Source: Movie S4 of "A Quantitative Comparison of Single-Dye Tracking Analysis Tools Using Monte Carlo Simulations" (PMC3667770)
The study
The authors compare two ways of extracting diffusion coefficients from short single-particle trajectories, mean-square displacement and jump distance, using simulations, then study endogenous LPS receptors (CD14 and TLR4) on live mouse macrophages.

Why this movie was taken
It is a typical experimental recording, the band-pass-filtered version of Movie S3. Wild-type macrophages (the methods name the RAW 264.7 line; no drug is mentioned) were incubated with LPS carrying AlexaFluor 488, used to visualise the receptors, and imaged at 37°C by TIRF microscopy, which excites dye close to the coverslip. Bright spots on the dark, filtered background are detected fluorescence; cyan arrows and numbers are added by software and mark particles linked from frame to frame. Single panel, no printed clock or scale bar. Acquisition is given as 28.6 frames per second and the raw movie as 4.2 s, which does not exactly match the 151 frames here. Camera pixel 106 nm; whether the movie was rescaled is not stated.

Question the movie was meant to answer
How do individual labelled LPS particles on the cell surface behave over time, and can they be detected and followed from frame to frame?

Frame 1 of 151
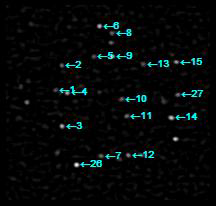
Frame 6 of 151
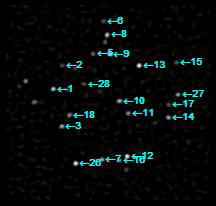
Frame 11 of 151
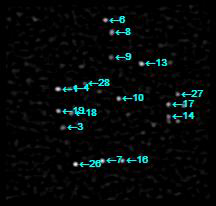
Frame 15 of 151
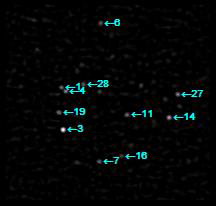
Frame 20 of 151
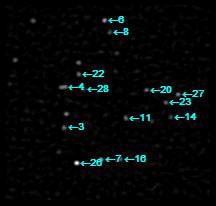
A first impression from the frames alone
Particle 50 walks into the place that particle 3 had left and stops there. Seen: 3 holds here from frame 1 to about 20, then creeps away and is lost. From frame 77, 50 appears about half a micrometre away, shifts over frames 82-91 onto nearly the same point, and stays within about 0.2-0.3 µm until at least 116. It is generally brighter once settled, with a faint phase at 108. The notes describe 3 leaving and 50 holding, but not that the two sites coincide. Inference: the membrane may contain a trap that outlives its occupant (cortical corral, receptor cluster or endocytic pit) and captures a second carrier more than two seconds later. An arrival by visible motion is harder to explain by blinking of one glass-stuck ligand. Brightening on arrest could be less motion blur or closer apposition to the glass.

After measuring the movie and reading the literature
Second LPS particle revisits a spot without stopping
In one macrophage, two labelled LPS particles about two seconds apart wandered over the same half-micrometre patch of membrane, but the second never stopped there, and whether the patch holds particles or was shared by chance could not be decided.

What is missing comes first. Nothing here shows a trap. The test for confinement is too weak for a corral of this size, and the membrane-height explanation I first preferred came out against when tested. There is one pair, one cell, and no independent movie.

I measured in Movie S3, the raw version of the same recording. The coincidence of place is seen. Particle 3 wandered around (61.8,127.2) in frames 1-22, then left and faded. The site stayed dark for about 2.2 s. A dim, blurred spot above it moved in at frames 86-89 and then occupied nearly the same ground, its centre 80 nm from the first, until it vanished after frame 119. Drift is below 0.2 pixel. The approach has gaps, so a swap of identities cannot be ruled out.

The stop is not seen. Particle 50's steps were 115 nm before (only six) and 105 nm after arrival (p=0.52). Three fixed spots in this movie show what arrest looks like: 23-33 nm rms against 131 nm for particle 50. Its short-time motion, about 0.11 um2/s, resembles the paper's mobile population, 0.14 (Table 1). An arresting pit or binding site is therefore contradicted for this particle.

Whether the patch confined it is open. Its displacement levels off, and an equal free walk is as compact in 5% of runs; particle 3 is unremarkable at 18%. Only 2 of 26 mobile tracks look confined, but simulated half-micrometre corrals are detected in only 12-32% of tracks of 15-31 frames, so that negative counts for little.

Particle 50 was brighter inside, 1189 against 698. A patch nearer the glass would explain that, yet at re-used sites only 4 of 10 tracks were brighter inside, particle 3 was not (0.90), and successive brightness maps did not match (5 of 11 positive).

Re-use across the field exceeds chance: 11 of 1047 pairs at 8 sites, against 1.8-2.8 pairs and 1.6-2.4 sites. Leaving this pair out, the interior shows 4 of 439 pairs against 1.4-1.6, not significant. Much of the excess lies on outlying, often elongated patches. I therefore lean, at about 40%, towards ordinary diffusion over the same ground, with a leaky corral (30%) and a shared near-glass patch (20%) not excluded.

The paper notes motion changes and possible compartments, not repeated sites, in what I could read; its docx images, including the ensemble trajectory plot, could not be viewed. Hotspots of overlapping tracks are already described for other membrane proteins (PMC7340497; PMC9320997).

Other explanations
(a) Leaky half-micrometre corral or domain outliving its occupant, about 30%. FOR: same footprint, MSD plateau for 50, Rg p=0.048. AGAINST: p=0.18 for 3; 2 of 26 mobile tracks confined. The population negative is weak, since power for a corral this size is only 12-32%, so this is not excluded.
(b) Shared patch of membrane nearer the glass, about 20%. I favoured this before testing it. FOR: 50 is 1.7x brighter inside than on approach; 3 fades at frames 26-27. AGAINST: over re-used sites, signal is higher inside the shared footprint in only 4 of 10 tracks (median ratio 0.88, p=0.92); particle 3 itself is 0.90; brightness landscapes of successive tracks do not correlate (mean rho 0.00, 5 of 11 positive, p=0.90; this pair 0.24-0.26, p=0.20). No height channel exists.
(c) Linking swap near frames 77-90: about 5%; would remove the visible arrival but not the shared site.
(d) Particle 3 returning: about 3%. It would need 1.8 um in 1.6 s, probability 1-3% at D 0.10-0.14 um2/s (my calculation).
(e) Immobilising pit, binding site or glass-stuck dye: about 2%; contradicted by 131 nm rms steps against 23-33 nm in fixed spots.

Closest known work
Nearest opened: PMC7340497 (passages): sptPALM hotspots defined as overlapping tracks of PSEN1 in fibroblasts; same kind of site re-use, different protein, and tested over several cells. Left as new: only that one pair of LPS carriers on one macrophage did this. PMC9320997 (passages): heatmaps in which overlapping confinement zones mark hotspots in neurons. PMC6906531 (passages): high-density regions of hundreds of nm treated as potential wells for calcium channels. PMC2952625 (passages): TRPM8 in 0.4-0.8 um corrals for 2-8 s; similar size, other cargo. PMC5691105 (passages): GPI-anchored proteins immobilised for seconds in nm areas; differs, 50 is not immobile. PMC7652837 (passages): CD14 mobility in macrophages, cites this paper; no site re-use in the passages read. PMC3667770 (opened): same data, motion changes, no site re-use. PMC6628812, PMC10036606: listed only, not opened.

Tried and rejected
Arrest on arrival: rejected (0 of 1; fixed spots as positive control). Membrane-height explanation: my earlier favourite, demoted because 4 of 10 tracks only are brighter inside shared footprints and landscapes do not match. 'No confinement in the population': withdrawn as evidence against a corral, since power is 12-32%. Motion blur as the cause of brightening: flux in the dwell does not follow step size (rho -0.05, p=0.78), so not supported. Display scaling as the sole cause: S4 noise varies 2-3 fold between frames, but fixed-display S3 shows the rise too. Drift: 27 holds 0.16 px SD over frames 1-80, 32 holds 0.17 px over 52-85. Repeated frames: none. Interior re-use without this pair: not significant (P=0.075-0.085). Simulated movie as null: unusable labels.

